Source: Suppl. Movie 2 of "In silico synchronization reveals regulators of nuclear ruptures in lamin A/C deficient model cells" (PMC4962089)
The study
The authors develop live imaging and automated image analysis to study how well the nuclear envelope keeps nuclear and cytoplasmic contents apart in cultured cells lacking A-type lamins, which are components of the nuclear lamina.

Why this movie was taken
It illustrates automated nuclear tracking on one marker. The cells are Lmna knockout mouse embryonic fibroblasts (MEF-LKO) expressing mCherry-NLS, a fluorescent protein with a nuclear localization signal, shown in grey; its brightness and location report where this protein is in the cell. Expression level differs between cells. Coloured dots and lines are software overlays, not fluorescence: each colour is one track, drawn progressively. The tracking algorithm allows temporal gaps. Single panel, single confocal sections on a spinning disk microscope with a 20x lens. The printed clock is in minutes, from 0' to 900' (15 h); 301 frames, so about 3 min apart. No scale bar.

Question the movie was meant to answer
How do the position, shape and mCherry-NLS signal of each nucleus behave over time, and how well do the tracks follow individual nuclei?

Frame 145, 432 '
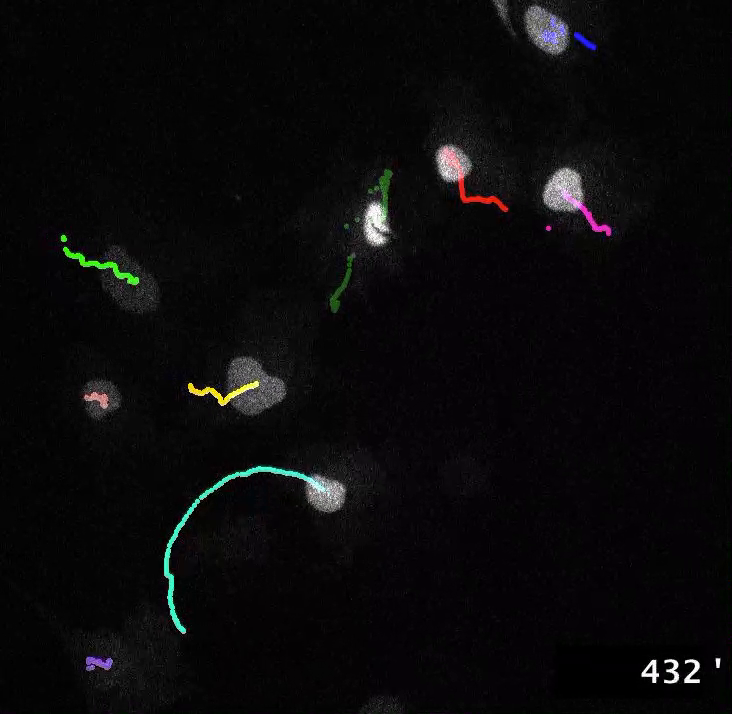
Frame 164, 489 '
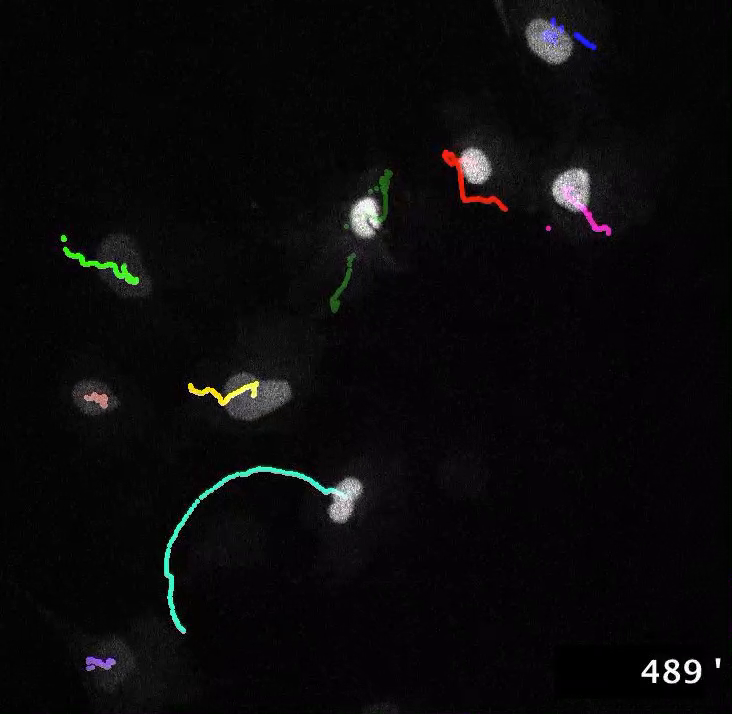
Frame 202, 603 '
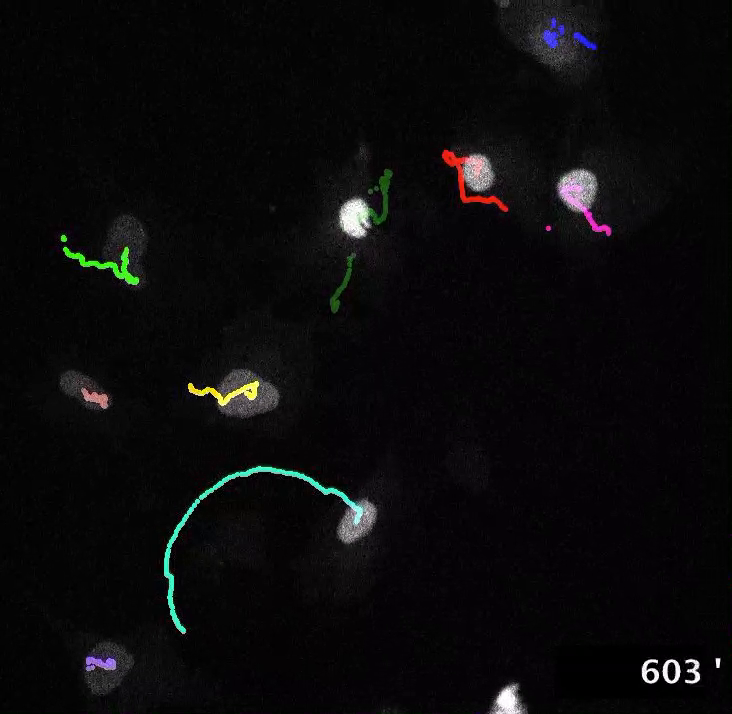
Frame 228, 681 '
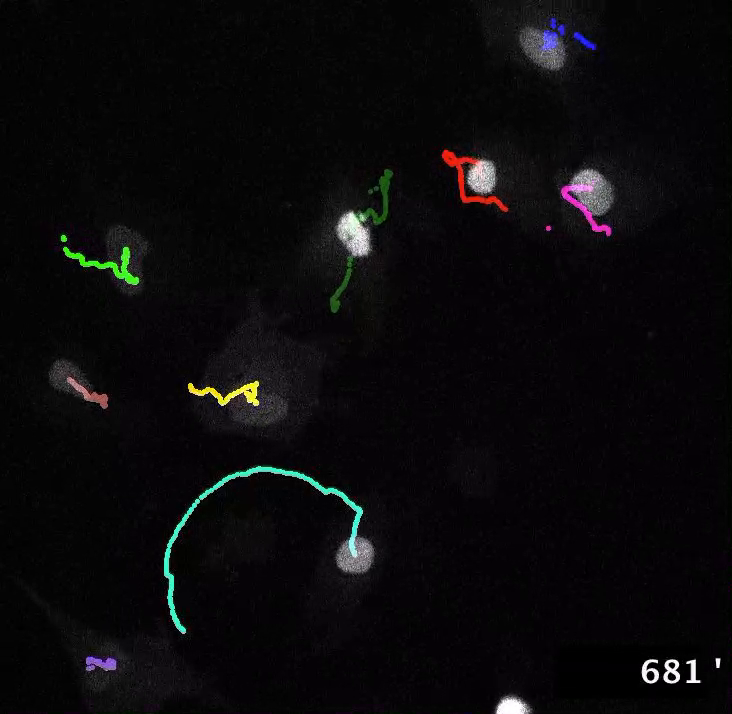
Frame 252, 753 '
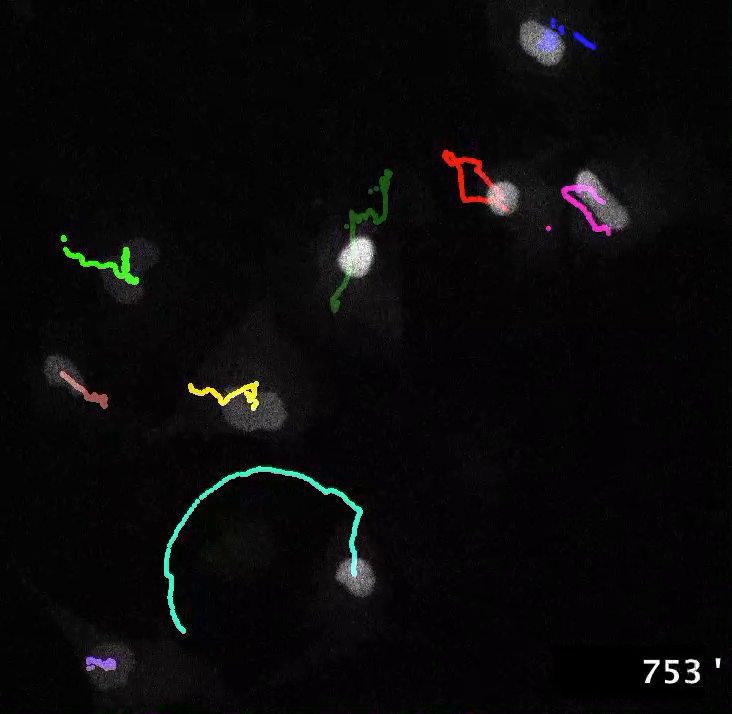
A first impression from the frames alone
Repeated fill-and-empty cycle that resembles a relaxation oscillator. The nucleus empties at 396', 651' and 894', each time from a visibly filled state. The two full intervals are about 255 and 243 min. If refilling or swelling itself restores the load on a weak site, the nucleus would fill, burst and reseal repeatedly instead of failing at random. The first interval argues against a fixed clock: the cell was already leaky at 0', so it was at least about 396 min. Shortening intervals or chance are equally possible with only three events.

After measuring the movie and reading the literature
Leaky nucleus empties three times, no proven clock
One nucleus lacking A-type lamins suddenly lost its marker protein three times and slowly took it back up, but its two similar gaps (258 and 243 min) do not establish a fill-and-burst oscillator: three of three neighbouring nuclei that burst twice waited about 5 to 7 hours after refilling, and a nucleus in another movie burst when only about 60-70% refilled.

The tests that would settle the oscillator (interval distributions in many cells, nuclear volume, slowed import) cannot be run on these movies. What follows shows that it is unsupported, not that it is impossible.

The faint lower-left nucleus does empty three times, 3 of 3 events confirmed. Nuclear mCherry-NLS falls by about half within one or two frames at 393-396', 651' and 894' while the cytoplasm brightens. Eight other nuclei stay within about 6%, and signal around the cell is roughly conserved, so this is redistribution. Intervals by onset are 258 and 243 min, after a first stretch of at least 393 min.

Some measurements favour filling as trigger. Before 3 of 3 events the nucleus was still gaining signal, 10-11% per hour, and projected area rose slightly before 2 of 3. The two intervals are closer than 97% of memoryless pairs, although this falls to 93-94% with a dead time of 100-150 min, and the cell was picked afterwards.

More speaks against. In 3 of 3 neighbours with a full interval, nuclei refilled and then stayed full for 294-417 min; signal was falling before 3 of their 6 ruptures and rising before the other 3. The target had no fixed bursting level: it passed its earlier level 66-99 min before bursting in 2 of 2 later phases. In Movie S1, the other cell with three ruptures, intervals were 171 and 81 min, and the last burst came when only 60-70% refilled, after correction with the H2B reference or cytoplasm. The first reader had named rupture at any stage of refilling as a refutation.

A dead time is expected, since an emptied nucleus cannot visibly empty again. Half-refilling took 102 and 114 min, in the paper's slow class. A rough reading of 33 rows in Fig. 2a suggests intervals more even than memoryless; a dead time near 100 min reproduces this. It is indicative only.

The events are in the source paper. Suppl. Fig. S1 marks two of the three on this cell, Fig. 1 shows a similar nucleus and Fig. 2a plots rupture times for 216 tracks. The authors call occurrence stochastic and, in what was read, analyse no intervals. Repeat rupture is also known from blebbed fibroblasts, progerin smooth muscle and lamin B1-deficient neurons.

Seen: three drops, refills and intervals in one cell. Inferred: envelope rupture. Untested: what sets the timing. Ordinary repeat rupture with slow recovery is most likely (about 80%); a fill-driven oscillator about 7%.

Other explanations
1. Relaxation oscillator, filling or swelling triggers the burst: about 7%. For and against as above; in particular for: still filling in 3 of 3 target events; against: long full waits in 3 of 3 neighbours, no fixed level, unequal intervals in S1. An oscillator with a drifting threshold in this cell alone is not excluded. 
2. Refractory period (reseal and re-import) followed by random failure, possibly at a persistent weak site: contained in the best explanation. A rough eye-reading of 33 Fig. 2a rows with three or more marks (116 intervals; median 134 min) gives mean relative difference of successive intervals 0.30, against 0.50 memoryless (0 of 400 simulations as low), 0.32 for a 40-min and 0.26 for a 100-min dead time. This goes against purely memoryless timing; but for a second measure, interval CV 0.44, a 40-min dead time (0.58) does not suffice and about 100 min (0.42) does. Row assignment is uncertain, rows with many marks were left fixed in the 100-min model, so it is indicative only. 
3. Focus, drift, bleaching, splice: under 3%. 
4. Mitosis: under 2%; no rounding or division seen. 
Remaining probability: other causes of timing, such as episodic contractility, not tested here.

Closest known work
Nearest: PMC4962089 (source, opened): same cell, same repeated rupture and refill; differs only in giving no interval analysis. PMC13761373 (opened at passages): MEF nuclei with blebs rupture repeatedly at the same bleb, 2.2 +/- 0.3 ruptures per bleb; no interval test in the passages read. PMC8409987 (opened at passages): repetitive ruptures in progerin smooth-muscle cells; no periodicity in passages read. PMC7529418 (opened at passages): repeated rupture-repair cycles in lamin B1-deficient neurons. De Vos 2011 is cited there on repetitive disruptions; not opened. Left as new: only an observation that two intervals in one cell are similar, which does not stand as a finding.

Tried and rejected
Fixed boxes in a check missed the nucleus and were discarded. The automatic detector's hits for the purple cell in a check were unreliable (overlay and border) and replaced by a check. Area just after each rupture is segmentation failure. First-phase N/C (up to about 30) is inflated by a cytoplasm box near background. Dark green drops at 63-180' are position or motion errors and not counted. Fig. 2a marks were read by eye. Neighbour signal is a smoothed maximum, so its slopes may include shape change. My earlier statement that area shows no rise is narrowed: it rose slightly before 2 of 3 events. Volume cannot be measured from single sections.

